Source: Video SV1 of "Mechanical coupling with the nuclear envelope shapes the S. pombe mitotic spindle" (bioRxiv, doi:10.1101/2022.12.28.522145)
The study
The authors use a laser to cut the mitotic spindle or the nuclear envelope in living fission yeast (S. pombe), which divide with the nuclear envelope intact, and film what follows, to study the forces on and within these structures.

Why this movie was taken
It is the basic spindle-cutting experiment in control cells, with no gene deleted and no drug (strain MWE2). The cells express GFP-Atb2, which labels tubulin, so microtubules are seen. Contrast is inverted: signal is dark on a light background. The thick dark bar in the central cell is the spindle, a single bundle of microtubules; parts of other cells are in view. The two arrowheads in the first frame probably mark the site to be cut (not explained in the text). Spinning disk confocal, single panel, one frame about every 3.5 s. Printed clock in min:sec, from -00:17 to 02:44; zero is presumably the cut. Scale bar probably 2 µm, as in the matching figure.

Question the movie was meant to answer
How do the two parts of the spindle behave after it is cut, in position, length and shape?

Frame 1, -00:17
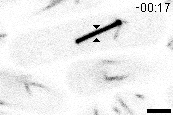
The spindle of this fission yeast cell separates the chromosomes inside a nucleus whose envelope never breaks down. From a spindle pole body embedded in the envelope at each end, microtubules grow inward and overlap antiparallel at the midzone. Other work shows that crosslinkers such as Ase1 hold this overlap together while kinesin motors, including kinesin-5 Cut7 and Klp9, slide the two halves apart, with tubulin added at midzone plus ends. The bundle therefore normally bears compression, pushing outward against the envelope and, until anaphase, against chromosome attachments. Cutting it breaks that strut and tests where the balancing forces come from: severed halves could be driven inward, pulled outward, or stay put, and could shorten, regrow or bend.

Here the spindle is still intact, a straight, dense GFP-Atb2 bundle about 4.1 µm long if the bar is 2 µm. Wild-type spindles of 2.5 to 4 µm have been classed as early anaphase B and longer ones as late (PMC4290452), so this one is probably in anaphase B, near that boundary; without a chromosome or pole marker this is an inference. Faint microtubules leaving one pole are probably astral, which fits anaphase. The straightness shows that any compression is below what would buckle the bundle. The marked site lies near the middle, probably in or beside the midzone. Neighbouring cells carry only thin, sparse bundles, typical of interphase arrays.

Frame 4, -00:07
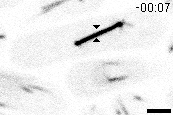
The spindle is still uncut and appears to be elongating, which would mean the midzone motors are sliding the two halves apart against the load of the intact envelope. The GFP-Atb2 bundle lengthens from about 4.1 to 4.3 µm in 10 s (with a 2 µm bar), or roughly 1.2 to 1.6 µm/min. This is close to the 1.2 µm/min measured for wild-type anaphase B elsewhere (PMC8205488), strengthening the staging in the earlier note, although the interval is short and astral signal at one pole blurs that end. The spindle stays straight, so it takes this load without bending. Tubulin is probably being added at the midzone to match the sliding, but the bundle is too bright here to show whether its density changes. The shift of the whole spindle toward one side of the field is shared by neighbouring cells, so it is not a net force on the poles.

Astral microtubules change much faster: one angled back beside the spindle, over 1 µm long, is lost within one frame interval. That would need shrinkage near 20 µm/min, against about 4 µm/min measured for spindle microtubules (PMC9018073), so it more likely swung out of the focal plane. Another pointing away from the same pole seems to extend and swing. Such sparse, short-lived fibres look poorly suited to pulling steadily on the poles, although the cut must test that.

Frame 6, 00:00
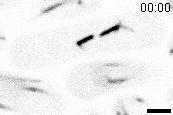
The spindle has been severed, and its two halves move inward almost at once: the intact bundle was carrying compression that has lost its strut. Within one frame interval (about 3.5 s), the GFP-Atb2 bundle becomes two fragments of roughly 1.5 and 1.9 µm across a gap of 0.5 to 0.6 µm, and the outer ends come about 0.6 µm closer, from about 4.4 to 3.8 µm, both moving inward. Bleaching alone would leave the poles in place and the halves aligned, but the fragments are now slightly offset sideways and tilted, so the mechanical link is broken.

Astral pulling should have drawn the poles apart, yet they approach even though an astral microtubule still extends from one of them, which supports the earlier doubt. The inward load could come from the stretched envelope, from chromosome attachments or from minus-end-directed motors; this frame cannot separate them, and tilting out of focus may add to the apparent shortening. The two fragments together are about 1 µm shorter than the intact bundle. That material was probably destroyed by the laser, though rapid loss from the new ends within the same interval cannot be excluded.

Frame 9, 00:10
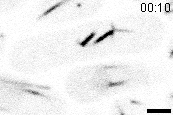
The severed halves keep collapsing toward each other as nearly rigid rods, so the inward force is moving the poles, not consuming the spindle. The outer ends close by about 0.8 to 0.9 µm in 10 s (with a 2 µm bar), several times faster than the earlier elongation. They slow with each frame, as expected of an elastic load relaxing against viscous drag. The GFP-Atb2 fragments stay about 1.5 and 1.8 to 1.9 µm long, so the cut ends do not rapidly depolymerize. Control fission yeast spindles behave this way in other work, whereas severed halves lacking Ase1 splay and depolymerize (PMC12871194), so crosslinking probably protects them. Their steady length also weakens tilting as the explanation for the approach.

The fragments rotate in the same sense, one more than the other, and their cut ends begin to slip past each other without buckling. They close across a visible gap, so motors crosslinking dense overlapping bundles are hard to invoke for the first movement, and the stretched envelope or chromatin could supply it. Minus-end-directed motors stay open, however: an earlier ablation study attributed the collapse of severed S. pombe spindles to Dhc1 (dynein) and Klp2 (listed in PMC12871194), perhaps acting through microtubules too faint to see here. One pole moves inward while its astral microtubule lengthens behind it, probably by growth, with no sign that it holds the pole back.

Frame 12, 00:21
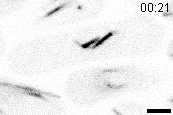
The inward collapse is running down, and the severed halves are coming back together side by side. The outer ends close by only about 0.25 to 0.3 µm in this 10 s (with a 2 µm bar), against 0.8 before, which supports a relaxing elastic load. The GFP-Atb2 fragments do not shorten, so the approach is absorbed by the halves sliding past each other. Their rotation is now in opposite senses, bringing the shorter half's cut end against the flank of the longer one.

With a pole at each outer end, these flanking microtubules should be antiparallel, as in a midzone. Crosslinkers such as Ase1 or motors could therefore be capturing them, although crowding could also push them together. Both cut ends now taper, and faint signal appears between the shorter half's pole and the other cut end, perhaps from splaying or limited regrowth.

The long astral microtubule shrinks to a stub, probably by catastrophe, without its pole springing back or changing course; a short one appears at the opposite pole.

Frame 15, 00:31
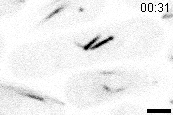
The inward collapse has nearly stopped, and the halves pivot against each other without rejoining into a stable bundle. The poles close by only about 0.1 to 0.2 µm, with no clear approach in the last 3 to 4 s, so the inward load is now small or balanced by resistance, perhaps from chromatin or the neighbouring half.

At 00:24 the halves line up and their GFP-Atb2 signals almost merge; by 00:28 the shorter half's cut end has swung away from the longer half's flank, leaving a narrow V that persists. The longer half's cut end stays close to the opposite pole. The capture suggested earlier was therefore brief, or the halves only crossed in projection. Any crosslinks formed by Ase1 or motors do not yet hold them parallel.

Both fragments remain straight, so each half's own crosslinking probably survives. The shorter half is still about 1.5 µm, while the longer one now reaches about 2.1 µm, roughly 0.2 µm more than just after the cut. The gain is a faint taper at its cut end, so a few microtubules may be regrowing there, though levelling into focus would look similar. The pivoting probably reflects poles turning within the flexible envelope. The short astral microtubule at the longer half's pole disappears without any evident recoil.

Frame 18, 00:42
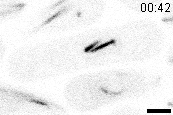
The inward collapse has stopped and the two halves are turning back toward parallel, possibly the start of a reconnection. The poles hold about 2.4 to 2.5 µm apart (with a 2 µm bar); any separation is too small to claim, so the inward load is now spent or balanced, and outward sliding has not clearly resumed.

The shorter half does most of the turning, closing the V by several degrees and bringing its flank nearer the longer half. Crosslinkers or motors could be zipping antiparallel microtubules together from the crossing near the shorter half's pole, but passive pivoting would look similar.

The shorter half's cut end fades and its GFP-Atb2 bundle looks 0.2 to 0.3 µm shorter, so modest depolymerization or tilting out of focus is possible; the longer half keeps its length. The astral microtubule at the shorter half's pole swings, then vanishes by 00:38, again without evident recoil, so it was not holding that pole in place.

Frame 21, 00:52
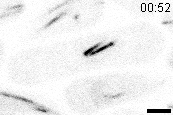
The severed halves are settling side by side, and reconnection looks more plausible, though they are not yet pushing the poles apart. The poles stay about 2.5 µm apart (with a 2 µm bar), so any remaining inward load is balanced and anaphase sliding has not resumed. The V narrows by only a few degrees, but signal begins to fill the space between the halves near the shorter half's pole, where the longer half's cut end lies. New or splayed microtubules crosslinked across that space, perhaps by Ase1, would explain this. Mere closeness blurring the two bundles together would look similar.

The shorter half's cut end regains roughly 0.2 µm as a faint taper that persists over several frames. A few microtubules may be regrowing there, or the end may be returning to focus; either way, the earlier apparent loss was not sustained depolymerization. The longer half keeps its length, and both stay straight, so neither is under a load that would buckle it.

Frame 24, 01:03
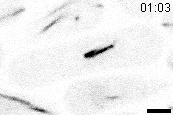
The severed halves are probably being zipped back into one bundle, the strongest sign of reconnection so far, though anaphase sliding has not restarted. The V closes progressively: the GFP-Atb2 signals join first near the shorter half's pole, where the two already nearly touched. By 00:59 only a slight dip remains between them, midway along the contact, and none is visible at 01:03. Crosslinkers such as Ase1, perhaps with motors, could do this by capturing antiparallel microtubules and recruiting neighbouring ones as the halves align. The order alone does not show it, because two rods converging at one end would merge first there simply by blurring together. The result is lopsided, thick over about 1 µm beside the shorter half's pole and thinner toward the other, as expected if the overlap lies off-centre.

The poles stay about 2.5 to 2.6 µm apart, so the alignment comes from turning, not renewed inward collapse. The halves could instead be stacking in projection, as may have happened at 00:24; persistence will help distinguish these. The shorter half's faint tip is no longer distinct, so it may have joined the bundle or depolymerized. A faint, short astral microtubule reappears at the longer half's pole without visibly moving it.

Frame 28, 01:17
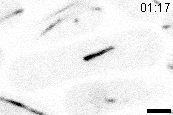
The severed halves now behave as one bundle, making true reconnection more likely than chance stacking in projection. The joined GFP-Atb2 signal persists for 14 s, whereas the alignment at 00:24 broke apart within one frame. It also tightens: the broad, uneven region beside the shorter half's pole narrows by about a quarter to a third, and by 01:10 the bundle is straight with no visible gap. Crosslinkers such as Ase1 drawing antiparallel microtubules closer would explain this compaction.

The poles stay about 2.6 to 2.7 µm apart (with a 2 µm bar), without a separation beyond measurement error, so the joined bundle holds the poles against any remaining inward load but sliding has not visibly restarted.

The bundle as a whole dims by about a fifth to a quarter, and the segment nearest the longer half's pole most of all, becoming thinner and fainter. The spindle may be drifting or tilting out of focus, which would exaggerate the narrowing, or that end may be losing microtubules; bleaching alone would not affect one end selectively. The astral microtubule there is lost by about 01:10 to 01:13, without the pole recoiling.

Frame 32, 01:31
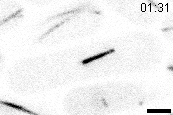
The reconnected spindle has probably resumed anaphase sliding, so the repaired bundle is again working as a strut. The poles stay near 2.7 µm apart until about 01:24, then separate to about 2.8 to 2.9 µm by 01:31 (with a 2 µm bar). Averaged since 01:03 this is only 0.5 to 0.6 µm/min, about half the rate suggested before the cut, and it comes almost entirely in the last two frame intervals. GFP-Atb2 brightens along the bundle at the same moment, so levelling into focus may account for part of the gain. The bundle stays straight as it lengthens, so the new connection appears to bear the inward load without buckling or coming apart.

GFP-Atb2 also becomes more even along the bundle: the thick region near the shorter half's pole is less pronounced, while the thin segment toward the longer half's pole darkens. Motors such as Klp9 and Cut7 sliding the overlap toward the middle, with tubulin added at plus ends, could explain this, as could the bundle levelling into focus. The recovery argues against lasting microtubule loss there. No prominent astral microtubule accompanies the elongation, which favours pushing from within.

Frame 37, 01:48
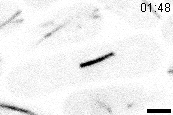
The repaired spindle keeps elongating, which makes resumed anaphase sliding firmer than in the last note. The poles separate by a further 0.1 to 0.15 µm, to about 3.0 µm (with a 2 µm bar), roughly 0.4 to 0.5 µm/min. The gain since 01:24 now accumulates beyond measurement error, so it was not only a return to focus, though the spindle is still well short of its roughly 4.4 µm just before the cut. The downward shift is shared by neighbouring cells, so it is not a force on this spindle.

The bundle also takes on a slight, smooth bow from about 01:38 that persists. The inward load may be bending it as it pushes, or the two halves may have rejoined at a small angle; continued lengthening shows that the bend is not a collapse.

Dense GFP-Atb2 signal now reaches further from the shorter half's pole toward the other, consistent with the overlap being redistributed by sliding and tubulin addition, though focus could contribute. A faint astral stub at the shorter half's pole is gone by 01:41 while elongation continues, again favouring pushing from within.

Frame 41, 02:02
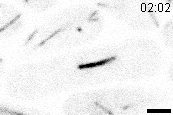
The repaired spindle keeps pushing its poles apart and turns toward the cell's long axis. The poles separate from about 3.05 to 3.25 µm (with a 2 µm bar), roughly 0.8 to 0.9 µm/min, too short an interval to claim acceleration. The whole bundle rotates by about 5 to 6 degrees over several frames. A growing strut may be settling along the nucleus as the envelope stretches lengthwise. No clear astral microtubule accompanies the turn, so pulling from the cortex lacks visible support.

The bow deepens slightly without slowing elongation, consistent with compressive bending, though a slightly kinked join remains possible.

GFP-Atb2 fades again over the third nearest the longer half's pole, while the rest stays dense. Sliding may be leaving fewer microtubules outside the overlap, or this end may be tilting out of focus; bundles in neighbouring cells also change in intensity. The evening-out noted at 01:31 therefore did not last, weakening it as evidence that the overlap had moved to the middle.

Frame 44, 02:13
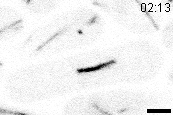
The repaired spindle keeps extending, but its turning has paused, so elongation does not require continued rotation. The poles separate from about 3.25 to 3.35 µm (with a 2 µm bar), about 0.5 µm/min. This single step is near measurement error, but it continues the trend since 01:03 and gives no sign of the acceleration left open earlier. Motor-driven sliding with tubulin addition remains the likeliest cause, because no clear astral microtubule appears at either pole to pull it.

The gentle bow persists without visibly deepening. The join is therefore holding, either with compression balanced by the bundle's stiffness or with a fixed angle between the rejoined halves.

GFP-Atb2 stays weaker over the third nearest the longer half's pole, as expected if fewer microtubules lie outside the overlap. Its brief recovery at the tip in the last frame is within focus flicker. Meanwhile, a short interphase bundle in a neighbouring cell fades almost completely, by depolymerization or by leaving focus, while the spindle persists, consistent with its denser crosslinking.

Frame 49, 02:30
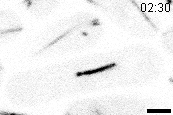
The repaired spindle continues to extend, perhaps more slowly, as its microtubule mass becomes more evenly distributed between the poles. The poles separate from about 3.3 to 3.4 µm (with a 2 µm bar), roughly 0.4 µm/min; this gain is too near measurement error to establish slowing. The spindle's angle barely changes and no clear astral microtubule appears, so sliding from within remains the best explanation.

The third nearest the longer half's pole is faint and diffuse at 02:20, then becomes compact and dense by 02:27 and stays so. Meanwhile, the bundle thins just inside the shorter half's pole, where it had been thickest. Sliding that carries the overlap toward the middle, with tubulin added at plus ends, would explain both changes, but the spindle tilting in focus could produce the same opposite shifts.

The bow appears slightly shallower. A tightly crosslinked join may be straightening, or compression may have eased; either way, the lengthening strut shows no sign of buckling.

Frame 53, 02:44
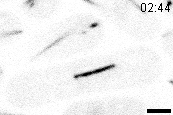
The repaired spindle keeps pushing its poles apart while straightening, so the rejoined bundle is still working as a strut. The poles separate from about 3.4 to 3.5 or 3.6 µm (with a 2 µm bar), about 0.6 to 0.8 µm/min, so the slowing raised earlier was probably measurement error. Since 01:03 the spindle has averaged roughly 0.6 µm/min. It has recovered only about half of the length lost in the collapse, since it measured roughly 4.4 µm just before the cut. No clear astral microtubule is present, which again favours sliding from within.

The bow flattens over several frames, as expected if crosslinkers are aligning a kinked join or the compressive load has eased; turning out of view could contribute. GFP-Atb2 near the shorter half's pole dims, then partly recovers within seconds, so intensity is weak evidence for where the overlap lies.

In a neighbouring cell, an interphase bundle retreats from its tip by about 2 µm, a speed typical of catastrophe, while the crosslinked spindle grows.

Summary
In fission yeast, the spindle elongates inside an intact nuclear envelope. Other work shows that motors slide crosslinked, antiparallel microtubules apart, pushing on the poles. Before the cut, this spindle was a straight GFP-Atb2 bundle that lengthened from about 4.1 to 4.4 µm (2 µm bar assumed), probably in anaphase B. From 00:00 it lay in two pieces, and its poles moved inward, fast at first and then slower, stopping about 2.5 µm apart by roughly 00:31. The halves therefore lost a compressed strut, and an inward load drove them together. The envelope or chromatin could supply it; an earlier ablation study instead implicated the minus-end motors Dhc1 and Klp2 (listed in PMC12871194).

The halves slid past each other, pivoted into a V after 00:24, then closed into one bundle by 01:03. Crosslinkers such as Ase1 probably zipped them together. The poles then held steady until about 01:24, after which the joined spindle lengthened to about 3.5 µm by 02:44. This averages roughly 0.6 µm/min since 01:03, about half the wild-type rate of 1.2 µm/min reported elsewhere (PMC8205488), and regains about half of the lost length. Astral microtubules came and went without visibly moving the poles, which favours pushing from within.

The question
The movie answers this clearly for position and shape, and partly for length. Both halves, with their poles, move inward at once (00:00 to 00:21), so the intact spindle was under compression. They stay straight but rotate, overlap side by side, separate into a V (00:28 to 00:42) and rejoin (01:03 to 01:17). Neither depolymerizes rapidly: the shorter half stays near 1.5 µm until they merge, and the longer goes from about 1.9 to 2.1 µm by 00:31, perhaps by slight regrowth at its cut end. Tilt, and the shorter half's fading tip around 00:42, hide small changes. Later lengthening (from about 01:24 to 02:44) belongs to the joined bundle. This is one cell without a pole or envelope marker, so the source of the inward load remains open.

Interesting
1. The collapse decelerates: the poles close about 0.6 µm in the interval of the cut, 0.8 to 0.9 µm in the next 10 s, and about 0.3 µm in the 10 s after that, close to an exponential with a time constant of about 9 s. This could be an elastic load relaxing against drag, but motors running out of overlap to pull on could also slow. I am fairly sure of the slowing, not of its source. Fit faster recordings across many cells, with an envelope marker, with altered envelope tension or chromatin compaction, and without Dhc1 and Klp2.

2. The halves align at 00:24, separate, then join lastingly from 01:03. Stable joining may need enough crosslinkers or the right angle. Confidence is moderate, since the first contact could be projection. Image Ase1 and a pole marker in three dimensions, and cut spindles lacking Klp9; without Ase1 the severed halves themselves depolymerize (PMC12871194), which would complicate the test.

3. The joined spindle has a lopsided GFP-Atb2 mass at 01:03, yet elongates after a pause of about 20 s. Pushing may not need a centred midzone, which sliding and growth could restore later. Confidence is low, because focus changes the intensity. Track Ase1 or Klp9, and photobleach marks on each half to separate sliding from growth.

